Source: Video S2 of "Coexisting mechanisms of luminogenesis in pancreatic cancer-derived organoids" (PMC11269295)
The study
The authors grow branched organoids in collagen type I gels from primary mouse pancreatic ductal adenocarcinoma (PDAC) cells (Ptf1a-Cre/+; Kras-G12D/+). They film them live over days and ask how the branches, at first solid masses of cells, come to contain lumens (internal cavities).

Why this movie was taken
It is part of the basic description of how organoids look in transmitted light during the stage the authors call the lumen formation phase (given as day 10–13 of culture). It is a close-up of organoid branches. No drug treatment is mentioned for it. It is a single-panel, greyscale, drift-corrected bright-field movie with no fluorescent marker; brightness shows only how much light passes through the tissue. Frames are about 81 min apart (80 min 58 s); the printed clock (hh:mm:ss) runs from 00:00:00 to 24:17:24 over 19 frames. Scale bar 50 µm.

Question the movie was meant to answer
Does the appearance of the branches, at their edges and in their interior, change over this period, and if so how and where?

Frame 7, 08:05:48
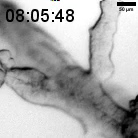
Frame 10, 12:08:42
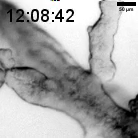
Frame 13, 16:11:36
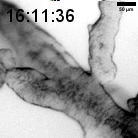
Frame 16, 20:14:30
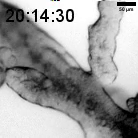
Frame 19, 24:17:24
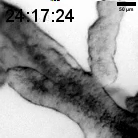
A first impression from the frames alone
The dense axis forms from separate fixed foci that later join. Seen: a faint dark patch is recognisable in the broad branch from about 05:23. It keeps roughly its place and darkens. A second patch or band, some tens of µm nearer the junction, is clear by 12:08, and a third, farther from the junction, by 20:14. They link by 22:56 and meet the granular band past the junction. The patches do not spread as one smooth front, so the faint early spot foretells the later axis. Established: in many tubular epithelia, separate microlumens form first and then fuse. Inference: the foci may be local sites of cell death, crowding or apical convergence that prefigure lumen foci. This would give a pre-pattern readable many hours ahead in unlabelled images.

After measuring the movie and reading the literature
Dark branch core appears as patches, then joins
In one branch of one pancreatic cancer organoid, the core darkens at one nearly fixed patch hours before the tissue beside it and later becomes a continuous strip, but part of the patchy look may come from changing focus, and the darkening itself is already described in the paper.

What could not be tested comes first. Video S2 has no death or polarity marker and no depth stack, so the cause of the dark patches is open. Two tests that could be run came out against the stronger claim: the early pattern does not significantly predict the final one before frame 13 (frame 7: r=0.27, p=0.14), and in the caspase movie local darkening does not track local caspase gain.

These organoids begin as solid cell cords and hollow out later. The paper describes two routes: fluid-filled 'clear' microlumens that swell and fuse, and 'dark' lumens in which central cells die in place. Video S2 is its dark example.

In the one branch available, two of the three claimed patches hold up. One patch is 22 grey levels darker than its surroundings by 05:23 and 60 at the end, moving about 15 µm. A second, nearer the junction, stays weak until about 12:08. The third has no clean start. The first patch reaches half-darkening at frame 10, the tissue on either side at frames 12-15, and the gap beyond fills around frames 17-19. One smooth wave does not give this order. Absolute optical density separates patch and gap less clearly in the early frames.

Focus is the main worry. The branch edge sharpens about fourfold and jumps when the patches link. Refocusing alone does not explain the darkening: optical density over a broad disk rises from 0.40 to 1.55, and the last frame, blurred to the early softness, keeps a core several times stronger than the early frames show. It may explain much of the patchiness. In Fig. 1B, sharper frames of the same organoid, the early patch does not stand out and the core looks like a granular band fading from the junction.

In the caspase movie, along one tracked core, spots start apart and fill in: occupied bins go from 18% to 82%. There is also a regional order: 12 of 13 inner bins start before frame 24, 10 of 13 outer bins after frame 36. Later spots do not gather round early ones, with a rough null.

The best reading is ordinary cavitation, uneven along the core, with depth and focus adding to the patchy look. Darkening and death are in the paper; many-site nucleation and fusion of open lumens is known in this system (PMC9445099). What is left is a staggered order in one branch.

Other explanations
1. Focus and overlap: parts of one graded core at different depths enter focus. About 28% as the main cause of the patchiness. For: edge gradient quadruples and jumps when the patches link; sharper Fig. 1B frames look less patchy; gap and patch 1 have similar early optical density. Against: blur control and broad-area optical density.
2. A continuous or regional base-to-branch wave, pure form. About 8%. For: Fig. 1B looks graded; in mmc7, 12 of 13 bins between 0 and 369 µm start before frame 24, while 10 of the 13 bins with signal from 461 µm outward start after frame 36. Against: in Video S2 patch 1 precedes patch 2, which is nearer the junction; 3 of those 13 outer bins in mmc7 start early. Regional order plus local patches fits both.
3. A true pre-pattern of lumen nucleation sites (apical or polarity foci). About 4%. For: fault lines and microlumen nucleation are known in this system. Against: no marker, no lumen seen opening at a patch, early profile not predictive; in mmc7 late spots lie farther from early ones than a random-subset null (10.0 vs 8.2 px; rough null), and early caspase does not predict later gain (r 0.05-0.20, p about 0.3).

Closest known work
Nearest: PMC11269295 (source, opened): same movie, core darkening and in-place death along the centre. Left as new: only the staggered, patch-first order of darkening, in 1 branch.
PMC9445099 (opened): same organoid system; microlumens nucleate along 'fault lines', swell and fuse into one lumen. Same many-sites-then-join logic; differs in being open cavities, not dark precursors.
PMC8397473 (opened): salivary gland organoids; non-contiguous microlumens become contiguous, and induced lumen formation does not need apoptosis. Differs in tissue and mechanism.
PMC7801450 (not opened, abstract opening only): ZO-1/F-actin asymmetries mark the future salivary duct; a marker-based pre-pattern, which this movie cannot show.

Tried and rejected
First kymographs of mmc7 used a misplaced axis and then a whole-window registration that underestimated drift. The a check values (early-late r=-0.12; caspase vs darkening r=-0.33) and a check values (early-late about 0; gain vs darkening 0.47-0.53, p 0.08-0.12) are discarded for this reason, whichever way they pointed, in favour of local template tracking. There, early-late r is 0.24-0.34 (p 0.17-0.26) and gain vs darkening is about 0. The mid-late correlation there (0.85-0.97) is mostly persistence of the same spots. The nearest-neighbour null includes self-matches and at frame 31 is trivial (null median 0), so it is a rough guide; 'early spot has a late spot within 12 px' (all of 35, 40 and 49) is weak evidence of persistence because the spots are dense. A search for apoptosis foci in hollowing cords gave nothing relevant. The tool budget is used up; no further test could be run.

